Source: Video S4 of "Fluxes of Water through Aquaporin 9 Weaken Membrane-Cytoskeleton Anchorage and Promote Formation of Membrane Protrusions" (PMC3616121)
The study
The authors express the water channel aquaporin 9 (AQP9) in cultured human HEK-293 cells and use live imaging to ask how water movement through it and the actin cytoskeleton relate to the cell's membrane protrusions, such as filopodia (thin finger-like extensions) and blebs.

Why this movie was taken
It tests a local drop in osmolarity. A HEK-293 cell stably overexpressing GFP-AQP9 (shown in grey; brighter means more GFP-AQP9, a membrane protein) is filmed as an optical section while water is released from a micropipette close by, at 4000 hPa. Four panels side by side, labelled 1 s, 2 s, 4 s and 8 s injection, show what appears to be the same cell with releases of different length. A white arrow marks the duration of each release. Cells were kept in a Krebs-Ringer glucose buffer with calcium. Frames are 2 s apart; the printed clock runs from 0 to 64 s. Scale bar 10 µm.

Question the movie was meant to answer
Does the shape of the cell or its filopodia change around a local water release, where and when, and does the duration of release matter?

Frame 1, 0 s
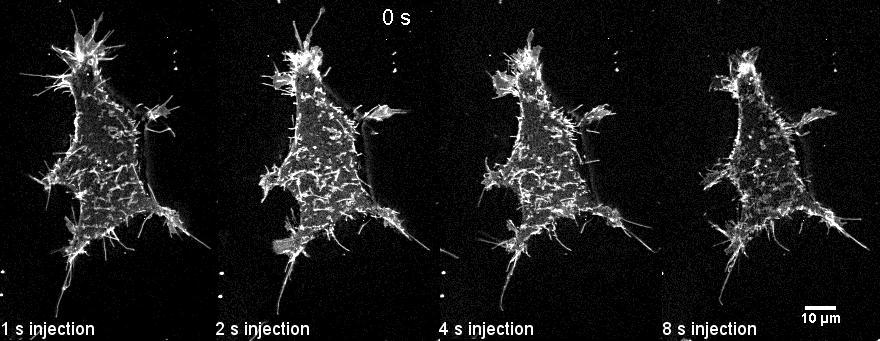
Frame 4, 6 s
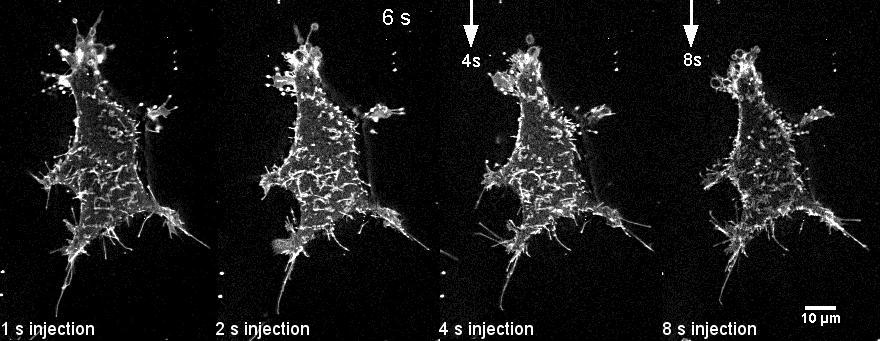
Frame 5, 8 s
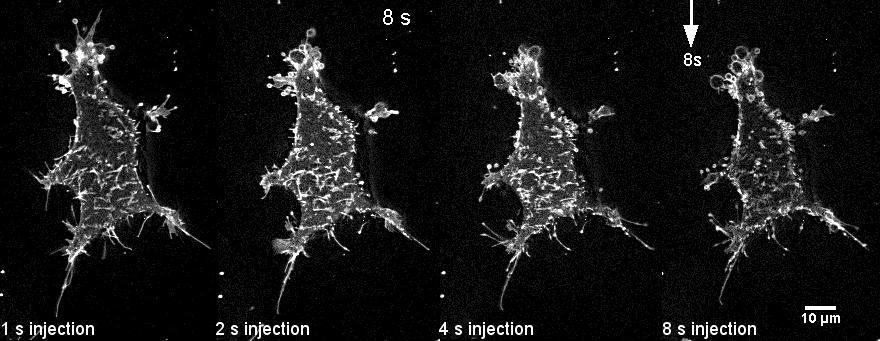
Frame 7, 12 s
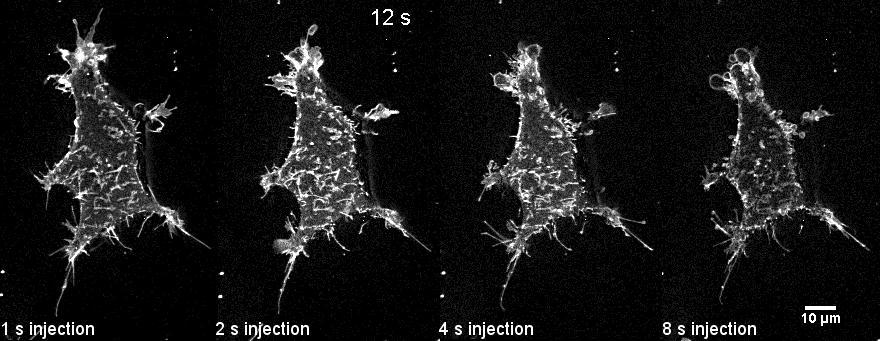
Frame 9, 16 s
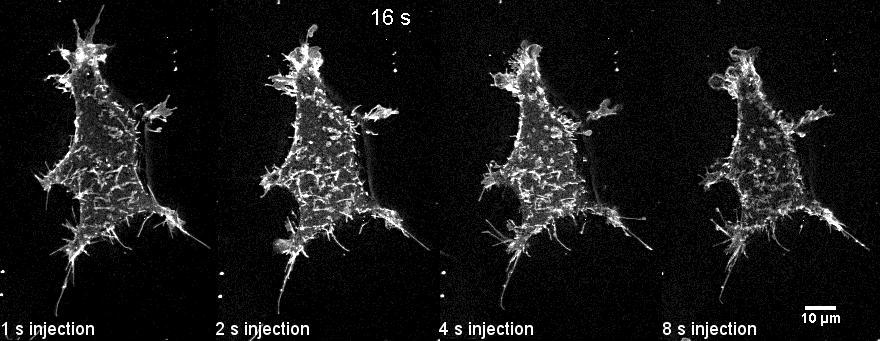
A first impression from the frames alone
Filopodia convert into bulbs and then larger blebs during the water release, and a 1 s release is enough. Seen: slender filopodia at 4 s carry round knobs or hollow GFP-AQP9 rings by 6 s. In the 8 s trial neighbouring rings coarsen into a few blebs of about 5 µm by 12 s, while the cell outline barely changes. Inference: water enters the thin tubes faster than it can equilibrate with the body and lifts membrane off the actin core, so a filopodium may be a bleb precursor. Bulbs merging would turn several actin-supported protrusions into one pressure-driven protrusion. Whether rings fuse or one inflates and absorbs its neighbours is not resolved at 2 s intervals.

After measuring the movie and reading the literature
Water puff turns filopodia into strings of beads
In one filmed cell, each of four water puffs, even one lasting a second, made the thin fingers bead up within about two seconds, as the authors reported; the large bubbles at the cell tip that could be followed swelled singly, and beads merging on one finger was seen convincingly only once, and even that is not proven.

Three tests the interpretation needs cannot be run on these movies: an isotonic micropipette jet, a cell without AQP9, and an actin marker during a puff. Cause and mechanism are therefore inferred.

What is seen is clear. In 4 of 4 trials on one cell, filopodia that are smooth at 4 s carry knobs or rings at 6 s (the 2 s and 4 s trials from the sheets). The change is strongest at the top and is not drift. The 8 s outline stays within about 3%, though the 1 s and 2 s outlines shrink about 5%. This is the authors' own result: Fig. 6 plots bleb diameter against release time, including 1 s, and Fig. 3 shows strings of beads.

The claim that the big apical blebs form by neighbouring rings coarsening does not hold for the two that could be followed securely (0 of 2). Each inflates as a single ring from about 2.5 to 4.6 µm, and the top one keeps its small neighbour. They arise from ruffled membrane, so they are poor evidence that a filopodium is a bleb precursor. Two smaller 2-to-1 or 3-to-1 replacements elsewhere are unresolved at 2 s.

Video S3, at 0.4 s, repeats the beading in its one water cell and shows none in its one buffer cell. One bead slides along a shaft and vanishes at a larger bead beside a branch or crossing in about 1.2 s. I first took the large bead's growth as support. On review it is not: that bead was already growing, and an unmerged bead grew almost as much (27% against 31%). Intensity is no cleaner, and another filopodium keeps both beads. So this is one possible merger, at about even odds. One touching bead on an adjoining strand stays separate for about 4 s.

The best explanation remains bulging of thin tubes by water entry. AQP9 probably enlarges it: the inhibitor cuts the 8 s diameter from 2.73 to 1.51 µm, but widening persists. The jet itself is a weakened, still open rival, and trial order on the same cell cannot be separated from duration in this movie.

The nearest known work leaves little new. Hypotonic medium bulges retraction fibres at junctions, and bulges on tubes are described as moving to and merging with them; puncta on such fibres coalesce; axon pearls swell in hypotonic solution. What would be left is one unproven merger on an AQP9-rich filopodium. Low interest.

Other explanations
1. Mechanical jet from 4000 hPa. For: response is local, filopodia bend or shorten. Against: buffer addition gives no beads in one S3 cell; inhibitor reduces the response. The S3 control is pipette addition, not the micropipette jet, so this stays untested for the main movie. About 0.07.
2. Rings from several filopodia fusing into the big apical blebs. For: fewer, larger rings by 12 s; one 2-to-1 ring replacement. Against: 0 of 2 securely followed blebs; one touching pair on different strands stayed separate in S3. About 0.15.
3. The S3 'merger' is overlap, defocus, or one bead shrinking while the other keeps growing. For: unmerged beads grew at a similar rate, size match not discriminating; beads and tips do blur. Against: the small bead is followed sliding in before it vanishes. About 0.5.
4. Beads are crumpled filopodia. For: 1 s trial filopodia look shortened afterwards. Against: hollow rings on visible shafts. About 0.05.
5. Trial order rather than duration. All four releases hit one cell and its start state differs between panels. Cannot be excluded in this movie; the paper also says releases went to the same cell, so pooling 8-18 filopodia does not remove it.

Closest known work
NEAREST: PMC11900186 (opened, passages): hypotonic medium makes retraction fibres bulge, over 80% at three-way junctions, disappearing after 3-5 min; bulges on tubes are described as migrating to and merging with junctions. Same: beading of tubes by water influx, reversibility, a bead moving into one beside a branch. Differs: retraction fibres, not AQP9-rich filopodia; tens of seconds, not under 2 s. Left as new: only one unproven merger on an AQP9-rich filopodium.
PMC3616121 (source, opened): same beads, duration dependence, inhibition, mechanism; no merging found.
PMC9950420 (opened, passages): puncta on retraction fibres move and coalesce; a tension jump beads membrane tubes. No osmotic puff in the passages read.
PMC11706780 (opened, passages): hypotonic solution enlarges axon pearls; cites earlier osmotic pearling of axons.
PMC7018976 (opened, passages): model with an energy barrier against bead fusion on nanotubes.
PMC11841990 (opened, passages): aquaporin and pressure in endothelial tip cells; no water-puff beading in the passages read.
PMC6391022 (abstract only): germ-cell blebs fill from cytoplasm, not outside water.

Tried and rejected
- Area pooling as proof of the S3 merger: rejected on review. Summed r squared before (29-34) matches after (30-31), but the large bead was already growing and an unmerged bead grew nearly as fast.
- Intensity conservation: group signal rose 40% before the event, so not a clean test.
- Kymographs of three S3 filopodia: one bead lost on the left; two stay at near-constant spacing for over 10 s in the middle; right one not scored because beads leave the line or blur.
- Automatic ring fitting locked onto bright spots before the merger; replaced by half-maximum radius with hand-placed seeds.
- Whole-panel mean difference is dominated by noise; replaced by regional correlation.
- S1 LifeAct movie has no water release, so it cannot test actin in the rings.
- Lasting shortening after the 1 s release: inspected only, not measured.
- Isotonic jet and AQP9-free cells: not in the movies.

